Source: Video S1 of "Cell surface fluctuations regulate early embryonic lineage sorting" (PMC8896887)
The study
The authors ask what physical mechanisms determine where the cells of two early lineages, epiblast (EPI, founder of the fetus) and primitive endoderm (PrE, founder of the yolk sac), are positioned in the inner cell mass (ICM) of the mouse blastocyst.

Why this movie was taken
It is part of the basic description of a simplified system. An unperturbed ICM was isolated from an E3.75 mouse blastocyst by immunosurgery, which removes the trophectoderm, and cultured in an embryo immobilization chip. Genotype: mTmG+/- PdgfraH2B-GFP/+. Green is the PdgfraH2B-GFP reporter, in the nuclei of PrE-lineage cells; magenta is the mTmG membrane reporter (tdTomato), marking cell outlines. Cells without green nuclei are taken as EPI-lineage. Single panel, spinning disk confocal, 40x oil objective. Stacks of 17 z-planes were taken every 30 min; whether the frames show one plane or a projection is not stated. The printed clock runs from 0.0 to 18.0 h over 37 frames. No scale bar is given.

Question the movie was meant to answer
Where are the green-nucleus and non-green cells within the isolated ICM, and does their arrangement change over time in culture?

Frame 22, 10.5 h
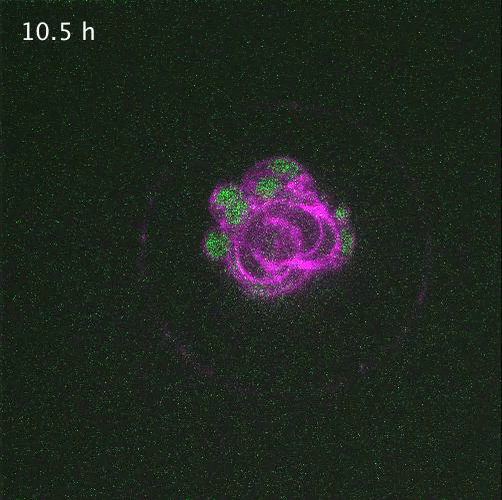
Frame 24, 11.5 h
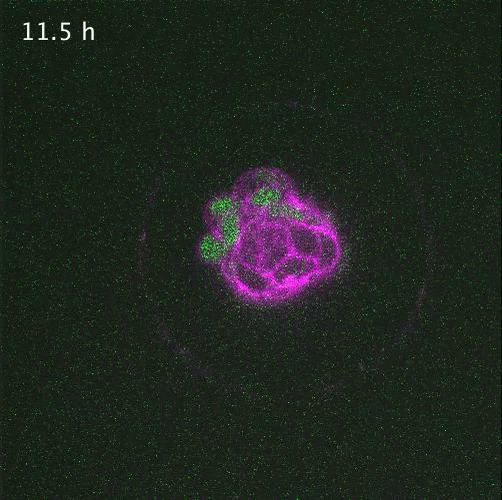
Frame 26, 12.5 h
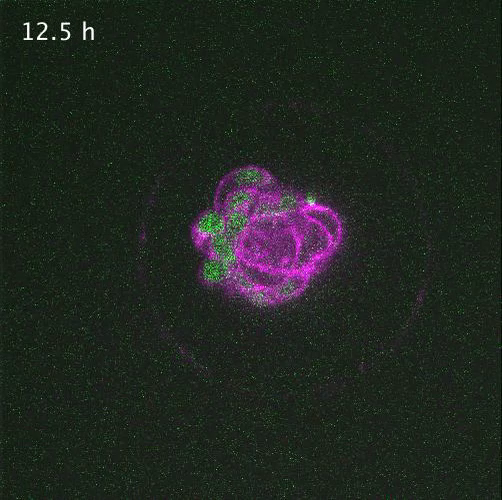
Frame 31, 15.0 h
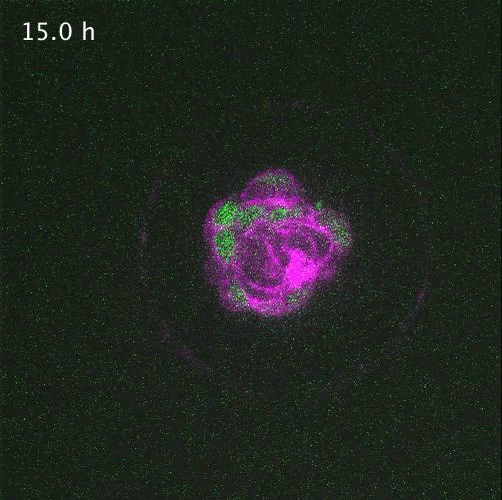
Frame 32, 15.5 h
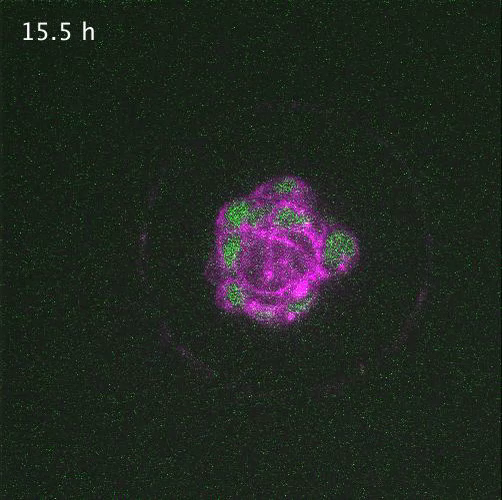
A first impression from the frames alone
The sorted ICM passes through a lopsided, partly unwrapped state and then re-encloses its core. In the frames, PdgfraH2B-GFP cells pile up on one flank by 10.5-12.5 h. The GFP-negative core meanwhile elongates toward the opposite flank and protrudes as a smooth pole of nested curved cells, with little clear reporter outside it in the section (about 11.5-13.5 h). From 14.0 h a GFP-positive nucleus lies over that pole, and by 15.5 h the core looks rounder and the ring is nearly complete. My notes treated this mainly as crowding plus tilt, and did not connect core elongation, loss of cover and recovery. Physics of adhering aggregates says the balance of tensions at free and shared surfaces sets full versus partial engulfment. A temporary change in that balance, or temporary jamming of the PrE cells, could therefore push the cluster toward a two-faced state like the polarised intact ICM. This is inference: a single section can lose a thin cover, and the cluster turns during the interval.

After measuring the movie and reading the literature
Embryo core seems briefly uncovered, perhaps only sectioning
In one optical slice of one small mouse embryo cell cluster, the inner cells seem to lose and regain their outer covering on one side for about two hours, but a published image that looks like another slice near that time shows covering-type nuclei there, so a real unwrapping is not established.

The claim needs three-dimensional cover and shape of the core over time. That cannot be tested: one slice of one isolated inner cell mass is public, and none of three other movies opened can repeat it.

What the slice shows is mostly as the first reader wrote. GFP-positive nuclei crowd the left flank, with the green centroid displaced by 0.40 of the radius at 12 h and 0.06 at 16 h. A GFP nucleus outside the right pole at 10.5-11 h is gone by 12-13.5 h (signal 56-60, then 5-9) and the pole is overlaid again by 15 h (52; background sd near 1.4). At frames 26-28 the pole ends in one sharp membrane.

Two parts weaken. The core elongates to about 1.6-1.7 but does not simply recover: it is 1.36-1.6 at 14-15.5 h, 1.08 at 16 h and about 1.5-1.6 at 17-18 h with the ring nearly closed. And earlier frames have larger green offsets and, at the stricter threshold, an equally wide gap.

Was the core really uncovered? The paper's Fig. 1C shows stills of this recording, apparently from another plane. The 12 h panel, labelled completed sorting, resembles frames 25-26 and has a GFP nucleus in the outermost crescent of the similar pole. The match is by eye, in one panel at one time.

A further test went partly against me. I had read the loss at frames 23-24 as a roll of the whole cluster. Membranes there register as well as anywhere (whole cluster 0.96, pole 0.82), so a roll at that step is unproven. The nucleus itself vanishes within 30 min without a displaced copy in the adjacent rim, which suits one covering cell leaving the slice. Its return is ambiguous: the signal also shifts along the rim while the cluster turns. The surrounding ring shows no clear refocus.

I therefore favour slice sampling of a patchy shell (about 55%), with a genuine small hole later filled as the main rival (about 30%). A change in the balance of tensions is unlikely (about 5%): nothing here measures it, and the source paper found no significant tension difference at this stage. PMC11906357 reports higher fluid-interface tension in EPI cells and predicts gaps when PrE area is short, so a hole would be little surprise. The existing 17-plane stack at 11-15 h would decide. Interest is low.

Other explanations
1. A genuine small hole in an incomplete PrE shell, later filled by movement, flattening or division, with no change in tension balance: about 30%. For: sharp bare pole; membranes at the pole keep their pattern while only the covering GFP goes; covered rim grows from 0.47 to 0.86; pEPI cells are scored on the outside of E3.75 aggregates (Fig. 3E); gaps are predicted in PMC11906357. Against: pole nucleus in Fig. 1C at 12 h. It can coexist with the best explanation.

2. Whole-cluster swing to partial engulfment and back, from changed tension or jamming (first reader): about 5%. For: GFP offset and core elongation rise together at 11.5-13.5 h. Against: elongation is as high at 17-18 h with a nearly closed ring; earlier offsets and gaps are as large; the paper found no significant pEPI/pPrE surface-tension difference; no angle or tension was measured here. PMC11906357 does report higher fluid-interface tension in EPI cells, so tension is not irrelevant in general.

3. Reporter change, e.g. pole cells are PrE with weak GFP that brighten later: about 5%. For: total GFP rises about twofold from 9 to 18 h. Against: the pole nucleus was already bright at 10.5-11 h.

4. Other, including death or extrusion of the covering cell, or bleaching, saturation, drift or splice: about 5%. A small very bright GFP spot near the pole (frames 21-28) could be debris; I did not resolve its origin. Technical causes were not seen.

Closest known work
PMC11906357 is the nearest (opened by passages; main text only): isolated mouse ICMs with PdgfraH2B-GFP, tracked in 3D (n = 8). Same: system, reporter, PrE sorting to the surface; EPI has higher fluid-interface tension; gaps with exposed EPI are predicted when total PrE area is too small. Differs: gaps come from cell proportion and size; no loss and return of cover in the passages read. Left as new: only a 2 h loss and return of cover, and that is not shown in 3D.
PMC7788919 (opened in part): wild-type and E-cadherin-null ES aggregates reverse their enveloped pattern, via a partial surface layer. Same: a sorted pattern can change. Differs: inversion in engineered cells over longer times.
PMC8896887 (source, opened): same experiment; reports one-way sorting.
PMC6364585 (abstract only): 3D model of tension and adhesion in sorting.
PMC3994041 (abstract only): outer embryoid-body cells gradually become PrE.

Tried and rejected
Rejected after test: my own reading of frames 23-24 as a depth change of the whole cluster; registration at that step is among the best in the movie. Also withdrawn: that the returning nucleus clearly entered from out of plane; it shifts along the rim as well. Rim coverage at low thresholds (15-20): contaminated by haze, replaced by nucleus gaps, which still depend on threshold. Whole-cluster aspect ratio: insensitive. Automatic core mask: trend only, leaks in several frames. Ring correlation: no jump, but not a depth measure. Registration of Fig. 1C to the movie: not possible, figure pixels could not be read by script (a check returned nothing); match is by eye.

